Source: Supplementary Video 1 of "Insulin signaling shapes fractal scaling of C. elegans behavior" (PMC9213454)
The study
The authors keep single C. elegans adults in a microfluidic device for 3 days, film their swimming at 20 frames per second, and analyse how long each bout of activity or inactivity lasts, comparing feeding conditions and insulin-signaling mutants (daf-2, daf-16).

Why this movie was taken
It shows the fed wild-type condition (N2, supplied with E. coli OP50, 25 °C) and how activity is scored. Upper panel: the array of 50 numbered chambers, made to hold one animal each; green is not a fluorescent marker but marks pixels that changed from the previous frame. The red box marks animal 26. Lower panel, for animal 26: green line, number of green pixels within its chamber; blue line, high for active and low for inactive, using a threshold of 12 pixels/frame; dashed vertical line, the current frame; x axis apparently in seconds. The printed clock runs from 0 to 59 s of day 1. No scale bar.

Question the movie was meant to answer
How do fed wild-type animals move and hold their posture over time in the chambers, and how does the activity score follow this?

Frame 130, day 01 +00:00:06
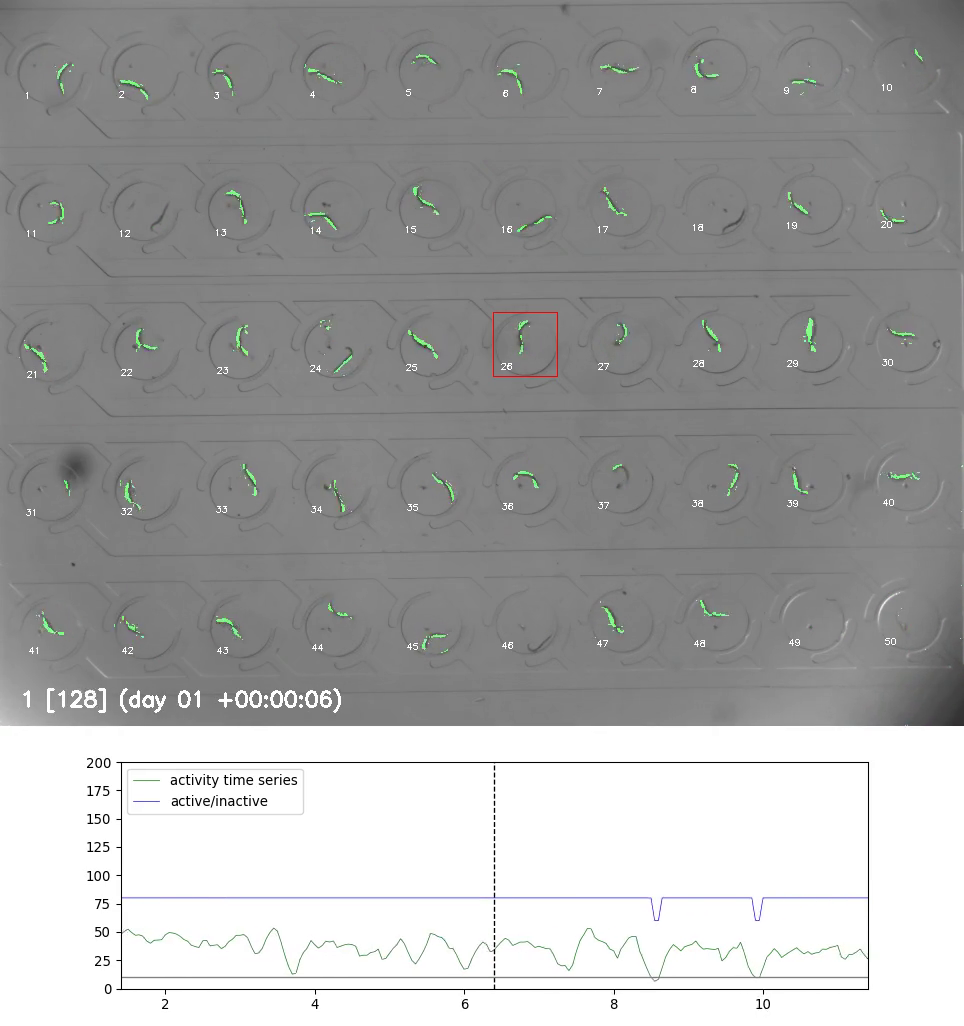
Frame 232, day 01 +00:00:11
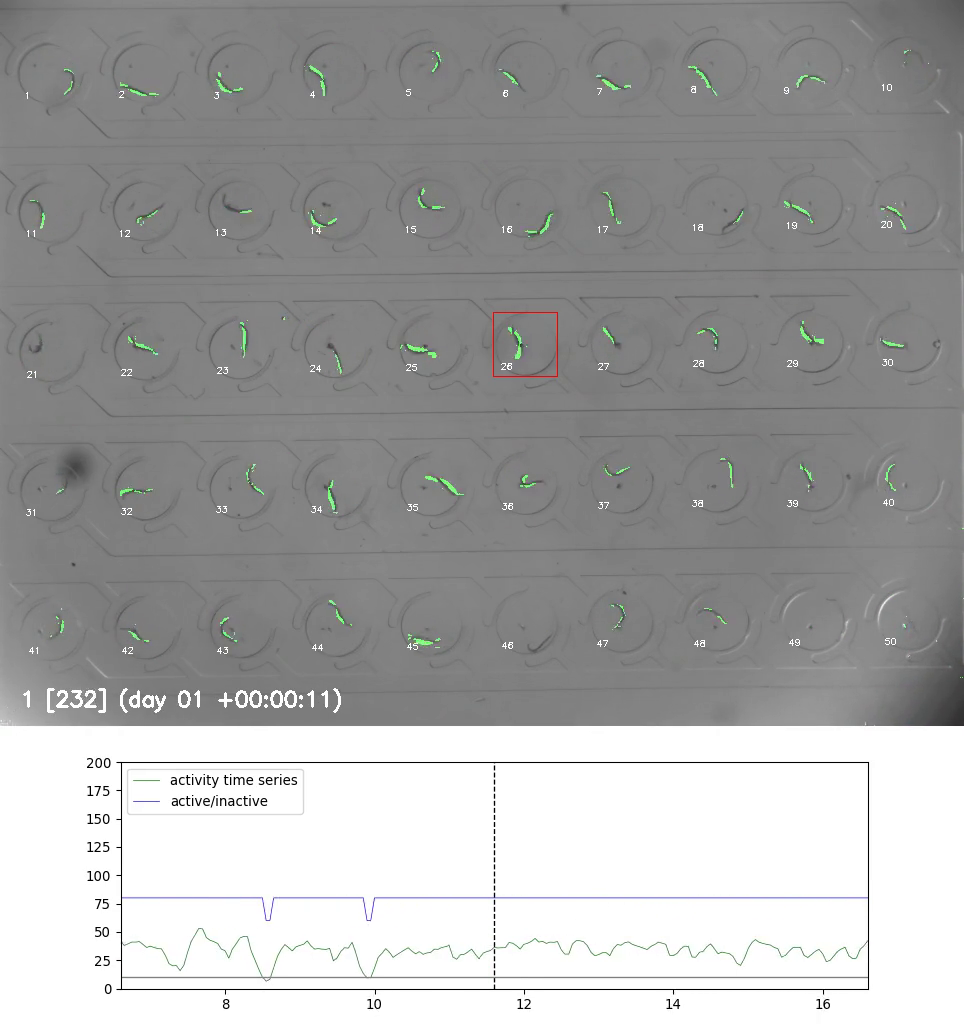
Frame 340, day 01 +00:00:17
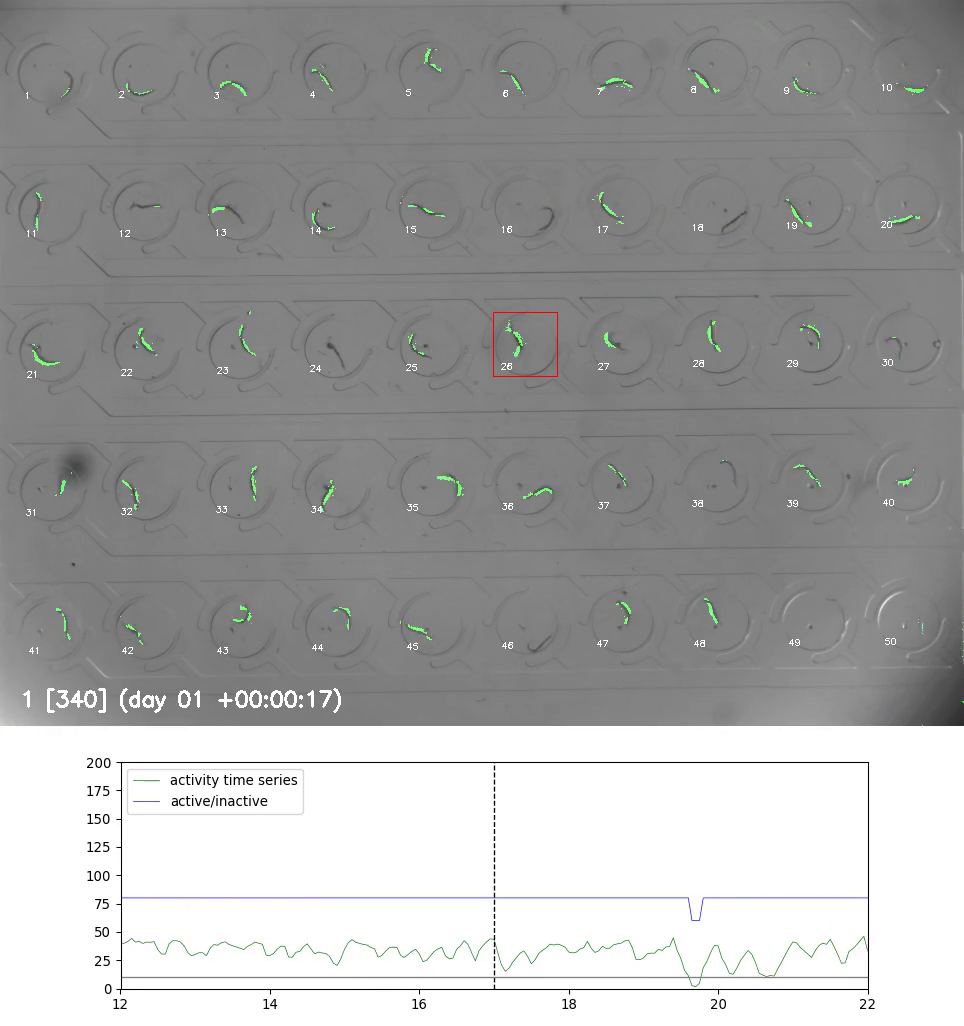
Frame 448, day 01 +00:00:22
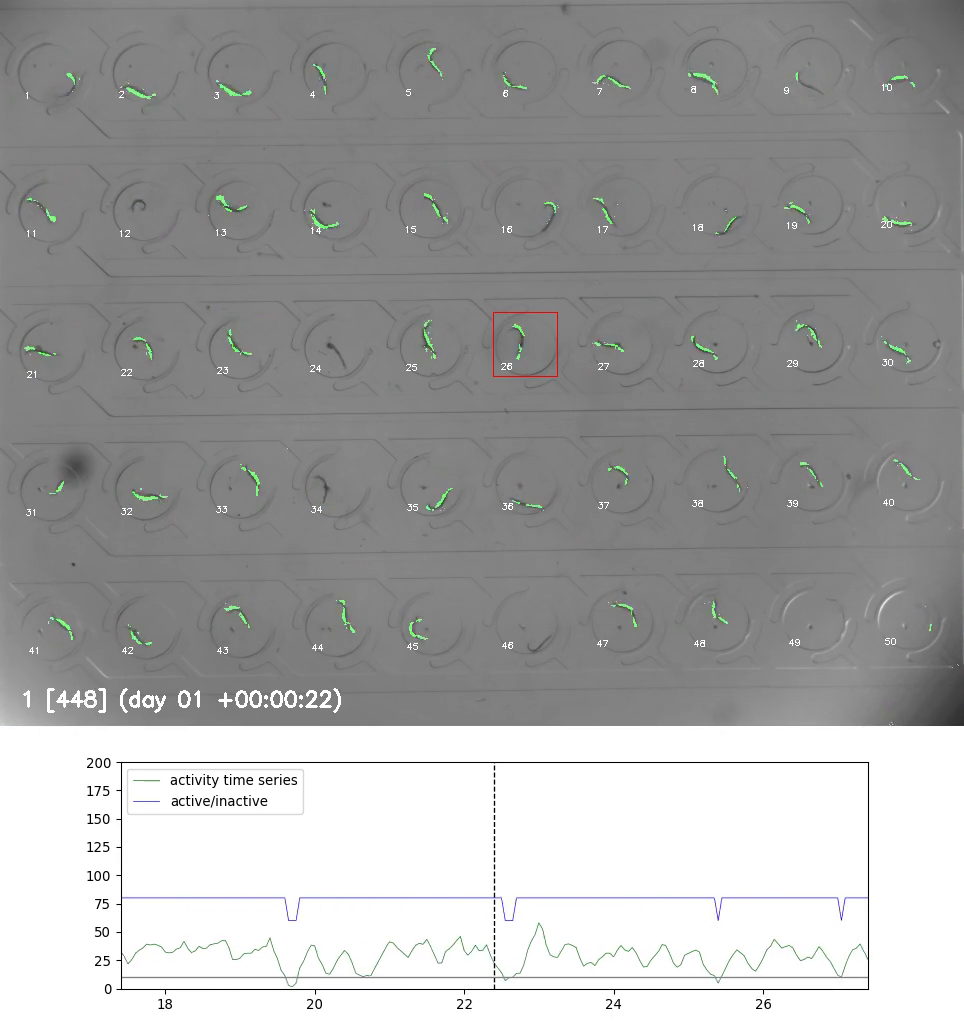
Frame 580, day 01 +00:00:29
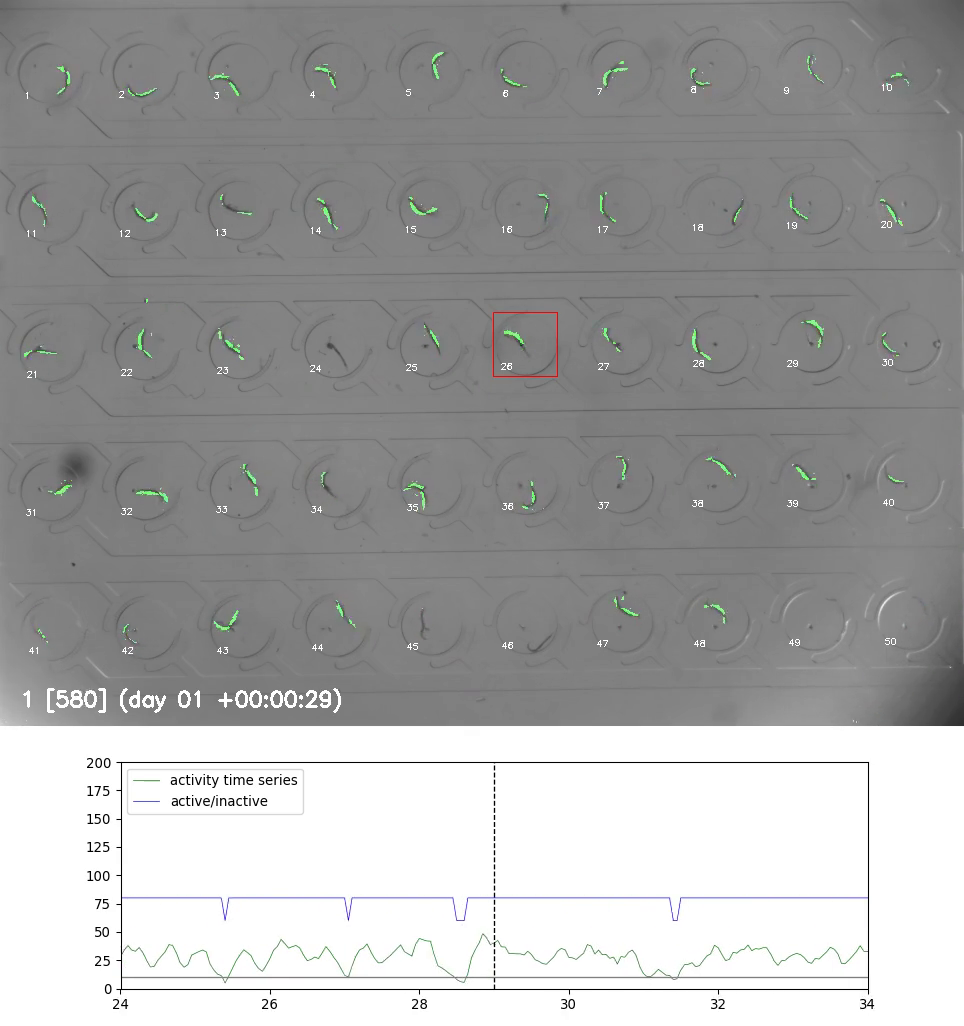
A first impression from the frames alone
On leaving rest, the straight part moves first while the hooked end stays locked. The frames show the same order in four animals: short sweeps or jerks of the straight part while the opposite hooked end keeps its bend (24 at about 4.7-11.7 s, 12 and 18 during the first 20 s, 46 from about 53.8 s). Movement reaches the hooked end of 46 only near 59.6 s. A sharply bent resting posture is known, but a fixed spatial order of release is not explained by the background. Inference: motor drive may return region by region. Alternatively, the hook is mechanically held by the wall or floor, or a tightly bent end simply changes few pixels.

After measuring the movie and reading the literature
Waking worms show no fixed order of movement
When resting worms start to move, the straight half led in only 36 of 85 scored rest exits (34 animals in three movies) and the bent half in 47, so the proposed straight-part-first order seen in one animal is not general.

A worm at rest in liquid often holds one end sharply bent. The first reader proposed that on leaving rest the straight part moves first while the bent end stays locked, in four fed wild-type animals. If general, motor drive might be returning region by region.

The test came out against this. Over three movies, 85 exits from rest in 34 animals had a clear hook: the straight half led in 36, the hooked half in 47 (p = 0.27). In the four named animals the split was 5 straight, 8 hooked.

The pattern is real in animal 46: after more than 50 s of near-stillness its straight half jerks several times while the hook stays bent, changing only at 59.9 s. Animal 24 does the reverse at all three exits; its straight end sweeps alone only after the hook meets a dark spot near the chamber centre. The spot could be the loading hole or debris, and that it holds the worm is inference. Animal 12 starts in its hooked half at four of five exits, and its bend flattens for a time. Animal 18 does both.

The measure can see the claimed pattern: it finds it in 46, and a simulated hinge of the straight half scores 1.0, while translation and rotation score near 0.5. First-frame, longer-rest and stronger-hook versions gave no straight-first rule. Wall contact does not explain the result: 5 straight and 4 hooked with the hook within 3 pixels of the wall, 31 and 43 farther away.

Several results go against a simple reading of pure chance. Rests of 5 s or more (5 v 14) and daf-16 (23 v 37) lean toward hook first, neither significantly. Wild type alone is 6 v 5 in five animals, so a modest bias there remains possible, and the hook's outermost quarter was silent slightly more often than the straight end's (6 v 4 of 11). Head and tail, muscle and neuron activity, and chamber size could not be tested. Compression makes small movements appear in steps.

The source paper reports posing and whole-chamber activity; no order along the body appears in the text passages, legends and figures I examined. The nearest known paper, PMC4099128, shows that strongly bent regions freeze first on entering larval quiescence and that bends are actively held. Nothing is established here beyond it. What is seen is variable, local restarts; their cause is untested.

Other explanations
1. Motor drive returns region by region, straight before hook. For: 46, 45, 18 at 11.6 and 15.3 s. Against: 12, 24, 47 of 85 exits. About 5% as a rule.

2. Mechanical holding by the wall. For: the hooks of 46 and 18 lie within 2 px of the fitted wall. Against: 18 is at the wall yet goes both ways, and wall contact does not change the balance. Not needed in general; untested for 46.

3. Holding at the centre spot (24, after 8.8 s). For: the straight end then sweeps about it, and a 0.1-mm loading hole lies at the chamber centre. Against: the spots vary and sit a few pixels off the fitted centre, so debris is as possible; hooks within 8 px of centre split 10 v 12. About 50% for this animal, inferred.

4. A bent end changes fewer pixels. Against: simulated translation and rotation score 0.51 and 0.55; sliding scores 0.30, favouring the hook and perhaps part of the hook-side count. About 10% as cause of a straight-first look.

5. Head moves before tail, whichever is bent. Not testable at 30-40 px body length.

6. Compression artefact. First changes are often multiples of 4 or 8 px, and the exits of 11, 12 and 24 fall together at 2.8-3.0 s, so some onset times may be set by the codec. Limits any order claim.

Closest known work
Nearest: PMC4099128 (passages read), L4 lethargus. On entering quiescence, high-curvature positions freeze first, then lower-curvature ones; static bends are actively maintained. Same: order by curvature and a held bend. Differs: entry rather than exit, larvae rather than swimming adults. No exit order seen in the passages read. What is left as new: nothing established; only a single-animal lead (46).

PMC7478975 (passages read): same group; swimming adults with sharply bent rest and posing; no order along the body seen.
PMC6834590 (passages read): adult microfluidic sleep, increased curvature, hockey-stick posture; no exit order seen.
PMC7252393 (read): head can move while the body is still in RIS-defective animals; no restart order.
PMC2834598 (one passage read): quiescence scored irrespective of nose or head movement.

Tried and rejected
Correction to my first report: only the 2.8-s exit of animal 24 had its ends swapped; the 4.7-s label was right. A check swapped both, so its counts (main 7 v 4, pooled 37 v 46, named 6 v 6) are replaced by a check. Two wall fits were discarded: the a check overlay shows the circle off the chamber wall, and a check put the hook of 46, which touches the wall, 13 px away. A check fits by overlay. The first script ran out of memory, redone in a check. Exits coincident with two or more other chambers were excluded, including daf-2 jolts near 12, 15 and 42 s. Some midlines are imperfect where debris or wall touches the body. No repeated frames in the main movie.

